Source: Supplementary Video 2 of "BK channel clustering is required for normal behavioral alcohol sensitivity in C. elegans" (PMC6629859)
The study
The authors use C. elegans mutants to ask how the BK channel SLO-1, a calcium- and voltage-activated potassium channel, mediates the effects of ethanol on movement and egg laying. They compare mutants of genes found in a genetic screen as regulators of SLO-1, including ctn-1, an α-catulin ortholog.

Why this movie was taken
It is part of the description of where SLO-1 is and how it behaves over time. Two panels show the dorsal nerve cord: wild-type above, ctn-1 mutant below. The grey signal is SLO-1::GFP, apparently from a genome-edited line with GFP fused to the C-terminus of SLO-1. The frame label reads ctn-1(eg1168), while the caption and text say eg1167. Widefield fluorescence, 63x objective; the methods give 200 ms intervals with 350 ms exposure. No clock or scale bar is shown, and many frames of the file are repeats. No ethanol is mentioned for this movie.

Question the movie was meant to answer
How is the SLO-1::GFP signal distributed along the dorsal cord, and how does it behave over time, in wild-type and ctn-1 mutant animals?

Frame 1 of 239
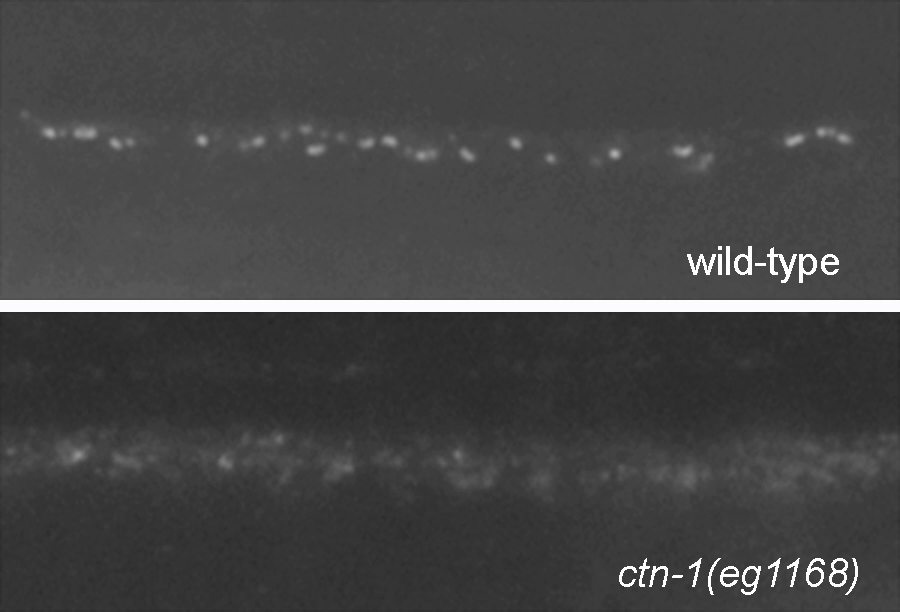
The dorsal nerve cord is a bundle of motor neuron axons that synapse en passant onto dorsal body-wall muscle. SLO-1 opens when depolarization coincides with raised calcium, and its potassium efflux repolarizes the membrane. From other work, the channel sits close to presynaptic calcium channels, where it shortens calcium entry and restrains transmitter release, and ethanol activates it. Its position therefore matters as much as its amount. CTN-1, the α-catulin, is thought to help tether SLO-1 in neurons and muscle, probably through cytoskeletal or dystrophin-associated scaffolds. The movie asks whether losing CTN-1 changes where SLO-1::GFP sits and whether it stays there.

In the wild-type animal, SLO-1 is concentrated in discrete, compact clusters strung along the cord, with little signal between them. This fits anchoring at presynaptic sites, although no synaptic marker is shown. In the ctn-1 mutant, SLO-1 still reaches the cord but spreads through a broader, hazy band, with only a few weak clusters standing out. Failed tethering is a likely cause; channel held in transport vesicles or in neighbouring muscle could also contribute, and widefield blur from a slightly different focus may exaggerate the spread. One frame cannot show whether any of these channels are mobile.

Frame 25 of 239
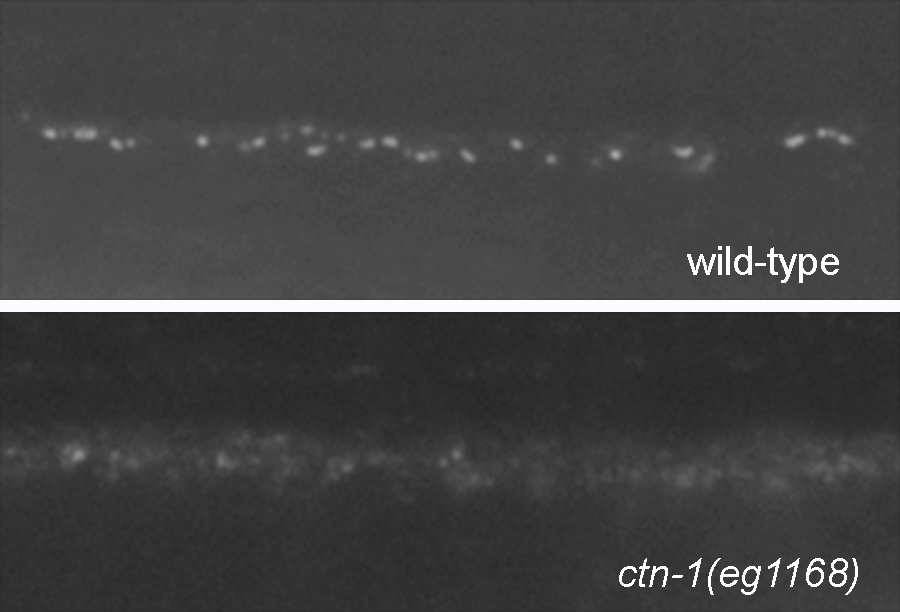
Wild-type SLO-1 clusters are held in place: each keeps its position, its spacing from its neighbours and roughly its brightness, and none visibly splits, fuses or leaves along the axon. This supports stable anchoring. It does not rule out individual channels exchanging within a cluster, since a steady balance of arrival and departure would look the same.

In the ctn-1 mutant, the band stays broad and a few brighter clusters persist in place, but the fine grain between them changes from moment to moment. Small spots sharpen, fade and regroup, and the signal beside one mid-cord cluster resolves into separate spots. Poorly tethered channels, in small vesicles or loosely held membrane patches, could produce this, and the remaining clusters suggest that some anchoring survives without normal CTN-1. No spot can be followed along a directed path, so axonal transport is not shown; noise in this dim signal or slight focus drift could explain part of the change.

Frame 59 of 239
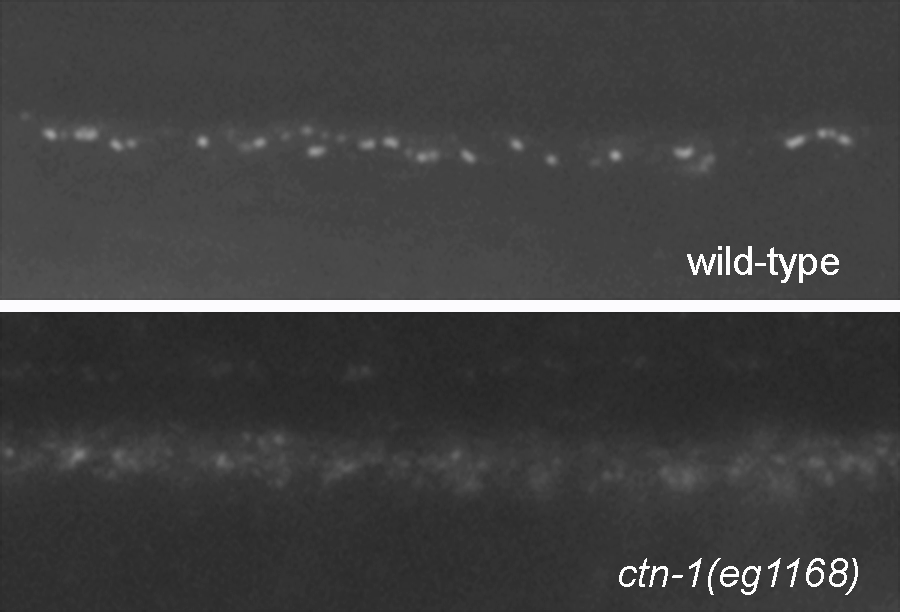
SLO-1 keeps the same overall layout in both animals, so neither cord shows net redistribution of the channel. Wild-type clusters hold their positions, spacing and relative brightness, extending the evidence for stable anchoring.

In the ctn-1 mutant, SLO-1 reshuffles on a fine scale inside a stable band. Broad patches stay put, including the hazy one toward the end of the cord, while the small spots within and between them change. A compact spot brightened briefly at the edge of that patch and then was lost, and the mid-cord cluster, earlier a pair of spots, is now dimmer and less resolved. Loosely held channels or vesicles jostling locally, or moving in and out of focus, would probably look like this. Noise alone is unlikely: compared with wild-type signal of similar local contrast, the mutant signal has so far fluctuated about five times more in variance, well above the tissue around the cord. Slight bleaching could contribute to the dimming, and no spot follows a traceable path along the cord.

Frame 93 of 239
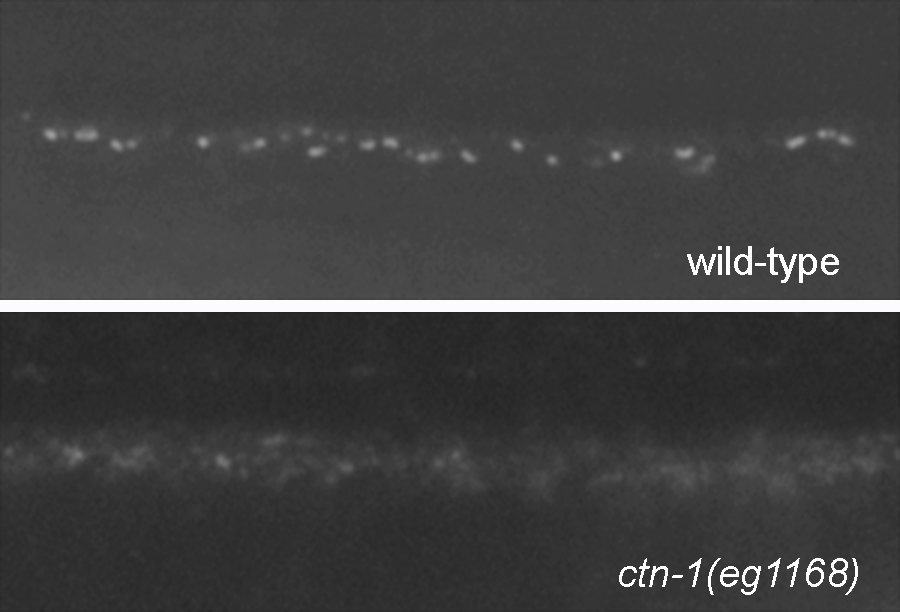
SLO-1 again shows no net redistribution in either animal. The wild-type clusters keep their places and relative brightness, so whatever anchors them still holds.

In the ctn-1 mutant, one cluster loosens while the band as a whole neither narrows nor spreads. A compact spot next to the brightest cluster, present since the first frame, gives way within a few exposures to a soft patch, and the peak does not recover in this interval. The patch as a whole keeps its share of the band's signal, and the bright neighbour stays distinct, so the channel probably dispersed locally rather than bleached or left. Elsewhere the changes reverse: a spot sharpened within the hazy patch toward the end of the cord, then melted back into it, and the mid-cord cluster again looks like two spots, which bleaching would not explain. Weakly tethered membrane patches or small vesicles moving over short distances could produce both. Focus remains a concern for the hazy patch, which blurred while another cluster sharpened. A few clusters outlast these fluctuations, supporting some residual anchoring without normal CTN-1. No spot travels traceably along the cord.

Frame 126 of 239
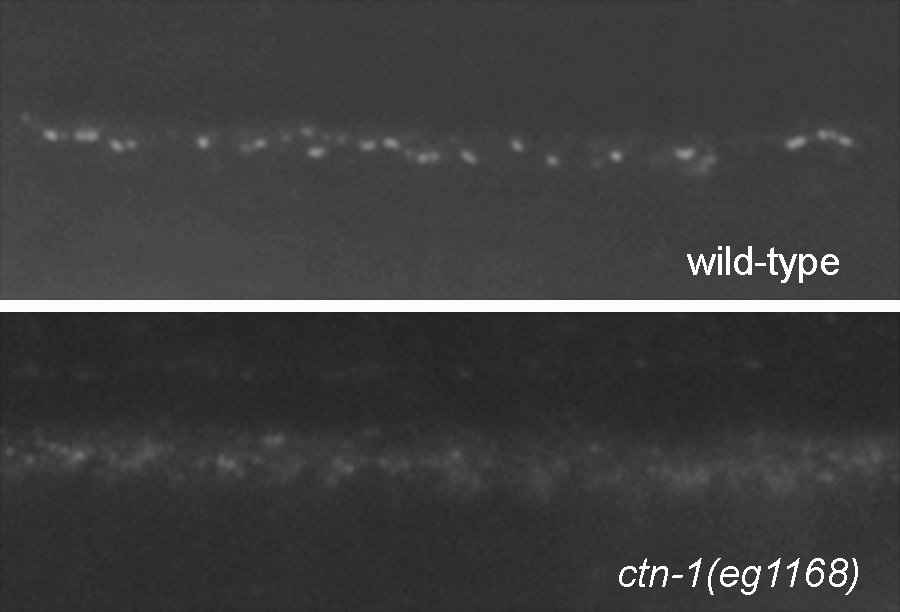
Wild-type SLO-1 remains anchored: the same clusters keep their spacing and relative brightness, with no visible exchange between them.

In the ctn-1 mutant, SLO-1 keeps fluctuating locally while its broad band stays in place. The hazy patch toward the end of the cord briefly resolved into compact spots, then softened again, so this was not lasting assembly of a cluster. Elsewhere, a long-lived bright cluster now looks weaker and more broken up, while another has a second small spot beside it. The mid-cord pair is dominated by one spot again. These changes are local and do not spread along the cord, which fits weakly held channel patches or vesicles jostling over short distances, although focus shifts could make dim, overlapping spots appear to split and merge. The residual anchoring suggested earlier therefore probably keeps SLO-1 near certain sites without keeping it compact.

Directed transport is not visible in the cord. On a faint line running parallel to it, perhaps a separate neurite, a dim SLO-1 spot has stayed in one place since the movie began and in the last exposure shifts slightly along the line, too little by itself to call transport.

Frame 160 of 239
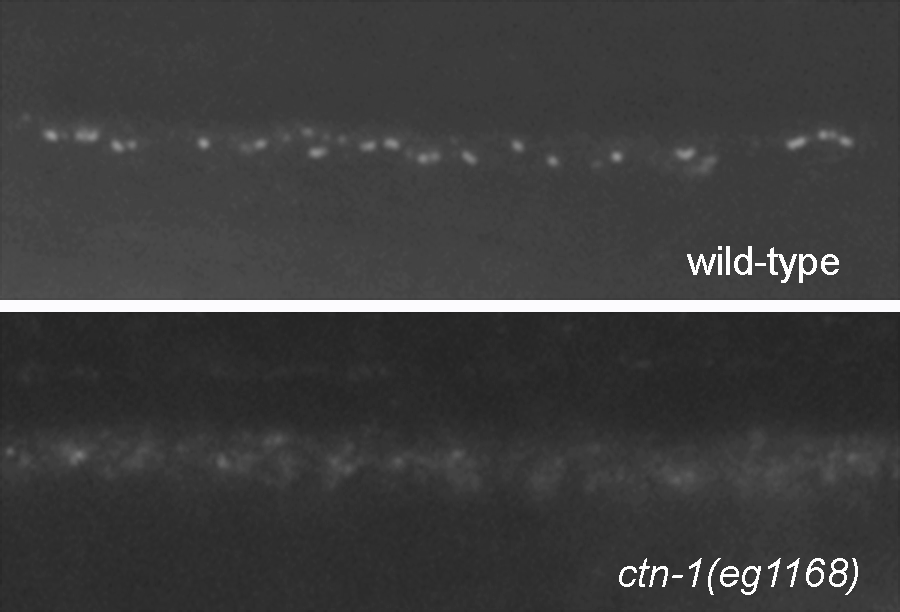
In the ctn-1 animal, SLO-1 now shows directed transport, outside the main band. On the faint line parallel to the cord, the dim spot that had stayed in one place since the start leaves its site and advances in one direction at a fairly steady pace, covering about a tenth of the imaged length in seven exposures. Other spots on the line stay put, so the animal itself is not moving. A vesicle carrying SLO-1, released from a pause and pulled by a microtubule motor along a neurite, is the most likely explanation; without a scale or an axon's orientation, the motor and direction relative to the cell body are unknown.

The channel stays anchored in the wild-type cord, where every cluster keeps its place and spacing. In the mutant cord it keeps marking the same few sites while its local arrangement loosens and tightens. One long-lived cluster, weaker and broken up in the last note, is a compact spot again, so the site was not lost. Farther along, a cluster with a second small spot beside it gradually loses that partner and is left as one dimmer spot. No spot visibly leaves along the cord, so the partner probably dispersed locally, merged or moved out of focus. The band is slightly softer overall, which fits focus drift or mild bleaching better than removal of SLO-1.

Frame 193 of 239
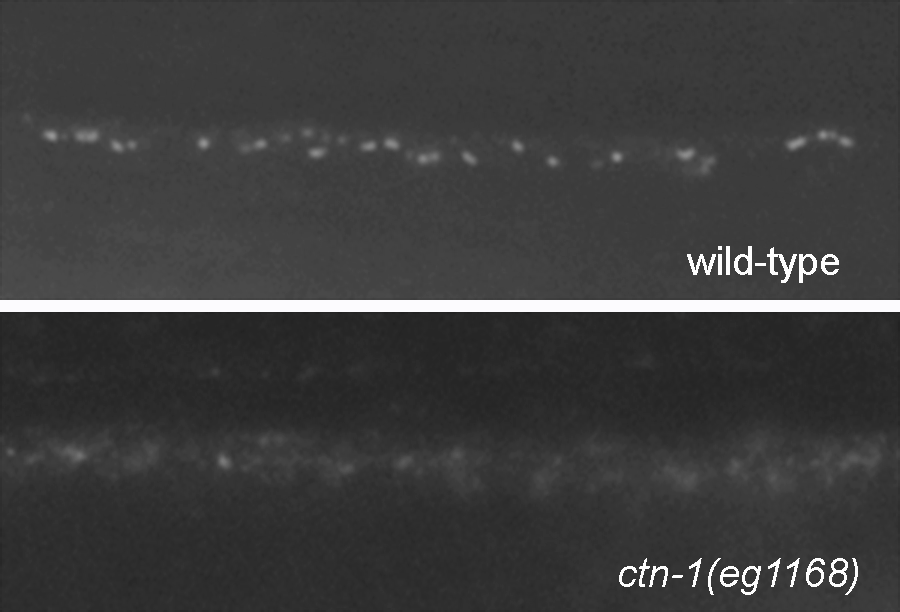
SLO-1 transport continues along the faint line in the ctn-1 animal. The moving spot reaches a stationary SLO-1 spot, overlaps it as one brighter spot, and a spot then emerges on the far side and continues in the same direction at a similar pace, leaving the stationary spot in place. Matching speed and direction on both sides make it likely that the same carrier passed by, although the overlap itself cannot show whether any channel was exchanged. Stationary spots before and after it rule out movement of the whole animal. A transport vesicle in a separate neurite remains the best reading, with no neurite marker to confirm it.

In the wild-type cord, SLO-1 stays anchored, with every cluster in its place. In the mutant cord, the channel keeps its broad band but shifts its local balance. One long-lived cluster becomes more compact, roughly doubling its contrast, while a patch beside it softens and another farther along loses definition. Since these neighbours change in opposite directions, bleaching alone cannot explain it. Loosely held channel could be regathering at a residual anchoring site, but a slight tilt or shift in focus would look similar, and no spot is seen passing between them.

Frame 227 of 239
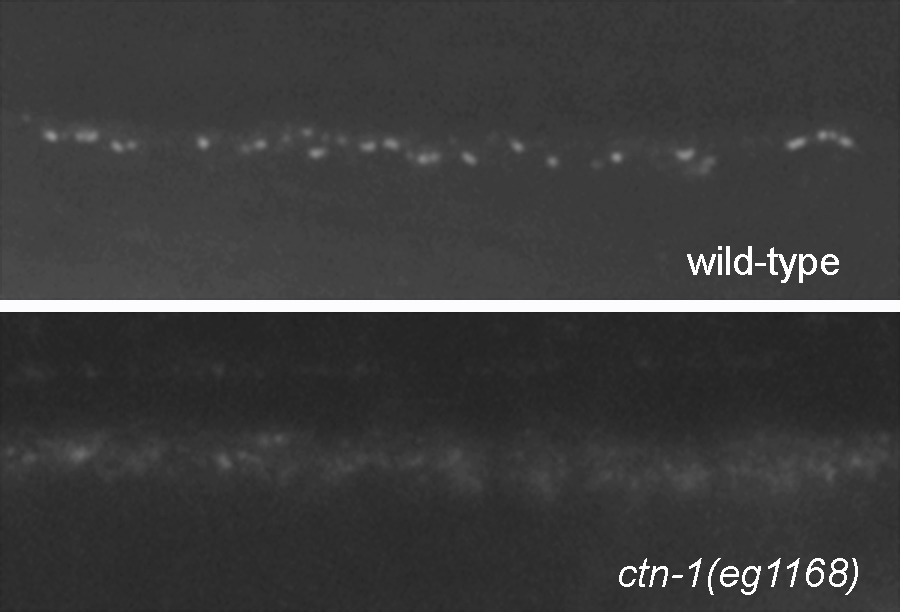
SLO-1 on the faint line in the ctn-1 animal keeps moving the same way at a nearly constant pace through most of this interval, which strengthens the case for a motor-driven carrier. By now it has crossed about a quarter of the imaged length since leaving its site. In the last exposures it approaches another stationary spot that flickers in place, and the two can no longer be separated securely.

In the wild-type cord, the channel stays anchored, with no cluster gained, lost or moved. In the mutant cord, it occupies the same broad band, but its fine pattern becomes less distinct. The patch toward the end of the cord gradually softens where it stands, small spots around it come and go, and the mid-cord cluster fades into the haze. Nearer the other end, the long-lived compact cluster dims but keeps its place, while a small group beside it remains distinct. Because the surrounding signal persists as the spots lose contrast, SLO-1 is probably not leaving the cord. Loosely held channel could be dispersing locally, but slow focus drift plus mild bleaching explains much of this softening equally well. No directed movement like that on the faint line can be followed within the cord, where crowded signal could hide it.

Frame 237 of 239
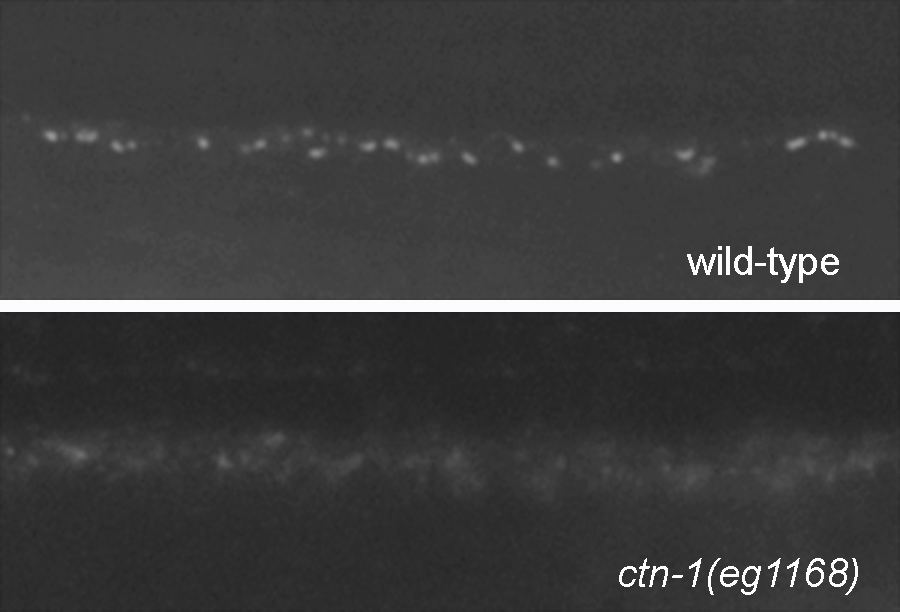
SLO-1 ends the movie with its distribution unchanged in both cords. Wild-type clusters have kept their places and spacing throughout, as expected if the channel is anchored, probably near release sites.

In the ctn-1 mutant, the channel is still rearranging within its broad band. The long-lived bright cluster is drawn out into a short streak, a small group farther along gathers into a more compact spot, and fine spots in the hazy patches toward the end of the cord sharpen or fade. Such mixed changes argue against bleaching alone and fit loosely held channels or vesicles shifting locally, although local focus changes remain an alternative. Along the faint parallel line, the travelling spot is now among a stationary spot and dim neighbours, so where its run ends cannot be seen.

If CTN-1 loss leaves SLO-1 less concentrated beside its calcium sources, the channel would probably restrain transmitter release less effectively; in other work, evoked synaptic responses are prolonged in ctn-1 mutants (PMC2928805). The movie shows the altered placement, but does not measure activity or an ethanol response.

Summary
SLO-1 lets potassium out when depolarization coincides with raised calcium. At synapses this restrains transmitter release, so the channel needs to sit near its calcium sources. The movie has no clock, and its 239 frames hold only 50 distinct exposures, so I give times as frame numbers.

In the wild-type cord, SLO-1 is packed into compact clusters at frame 1, and the same clusters keep their order, spacing and much the same relative brightness through frame 237, losing only a modest part of their contrast as the signal bleaches. This fits stable anchoring, probably at presynaptic sites, where SLO-1 puncta coincide with synaptic vesicles in other work (PMC4411755). Channels could exchange within clusters unseen.

In the ctn-1 mutant, SLO-1 reaches the cord but occupies a broad, hazy band throughout. Its fine spots sharpen, fade and regroup: one long-lived cluster breaks up around frame 126 and is compact again by 160, another peaks near 193, and one small cluster loosens into a soft patch between 69 and 78 and does not re-form. The band neither empties nor redistributes. Loss of CTN-1-dependent tethering would probably leave channels loosely held like this. Mild bleaching and focus drift contribute to the slow softening. Beside the cord, one dim SLO-1 spot makes a long, directed run from about frame 126.

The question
The movie answers the distribution part clearly for these two animals. SLO-1 forms discrete, compact clusters in wild-type and a diffuse band with a few weak clusters in the ctn-1 mutant, as frame 1 shows and every later frame confirms. Earlier work with a transgene in motor neurons also found broad SLO-1 in place of puncta in ctn-1 mutants (PMC4411755).

Over time, wild-type clusters are stationary (frames 1 to 237). Mutant SLO-1 fluctuates locally within a stable band, about five times more in variance than wild-type signal of similar local contrast, so noise alone does not explain it; local movement and focus changes are hard to separate. Directed movement is clear only on the faint line beside the mutant cord (frames 126 to 222). None could be followed in either cord, where crowded or bright signal could hide it. One animal per genotype, without synaptic or muscle markers, cannot show how general the difference is, whether the run depends on CTN-1, or which cells hold the dispersed channel.

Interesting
First, a dim SLO-1 spot on the faint line stays parked until frame 121, departs at 126, and crosses about a quarter of the imaged length by 222 at a nearly steady pace, apparently passing a stationary spot near frames 165 to 174. I am confident that it moves; that it is a motor-driven vesicle in a separate neurite is probable. Wild-type animals imaged on the same line, with a neurite marker and motor mutants, would show whether this is ordinary delivery of SLO-1 or follows from failed tethering.

Second, some mutant sites persist from frame 1 to 237 while at least one dissolves. The caption's allele, eg1167, carries an early stop codon and is considered severe or null (PMC2928805), so if that is the allele shown, a CTN-1-independent anchor is more likely than leftover CTN-1 function. I am moderately sure that the sites persist, less sure why. The frame label names a different allele, so this needs checking, along with an active-zone marker and double mutants with other scaffold genes.

Third, wild-type clusters are unevenly spaced and sit at slightly different levels across the cord, with long gaps. They may belong to different motor axons, or partly to muscle, where tagged SLO-1 also forms puncta (PMC5295816). The pattern is clear, its origin a guess. Cell-specific tagging of SLO-1 in cholinergic neurons, GABAergic neurons or muscle would resolve it.

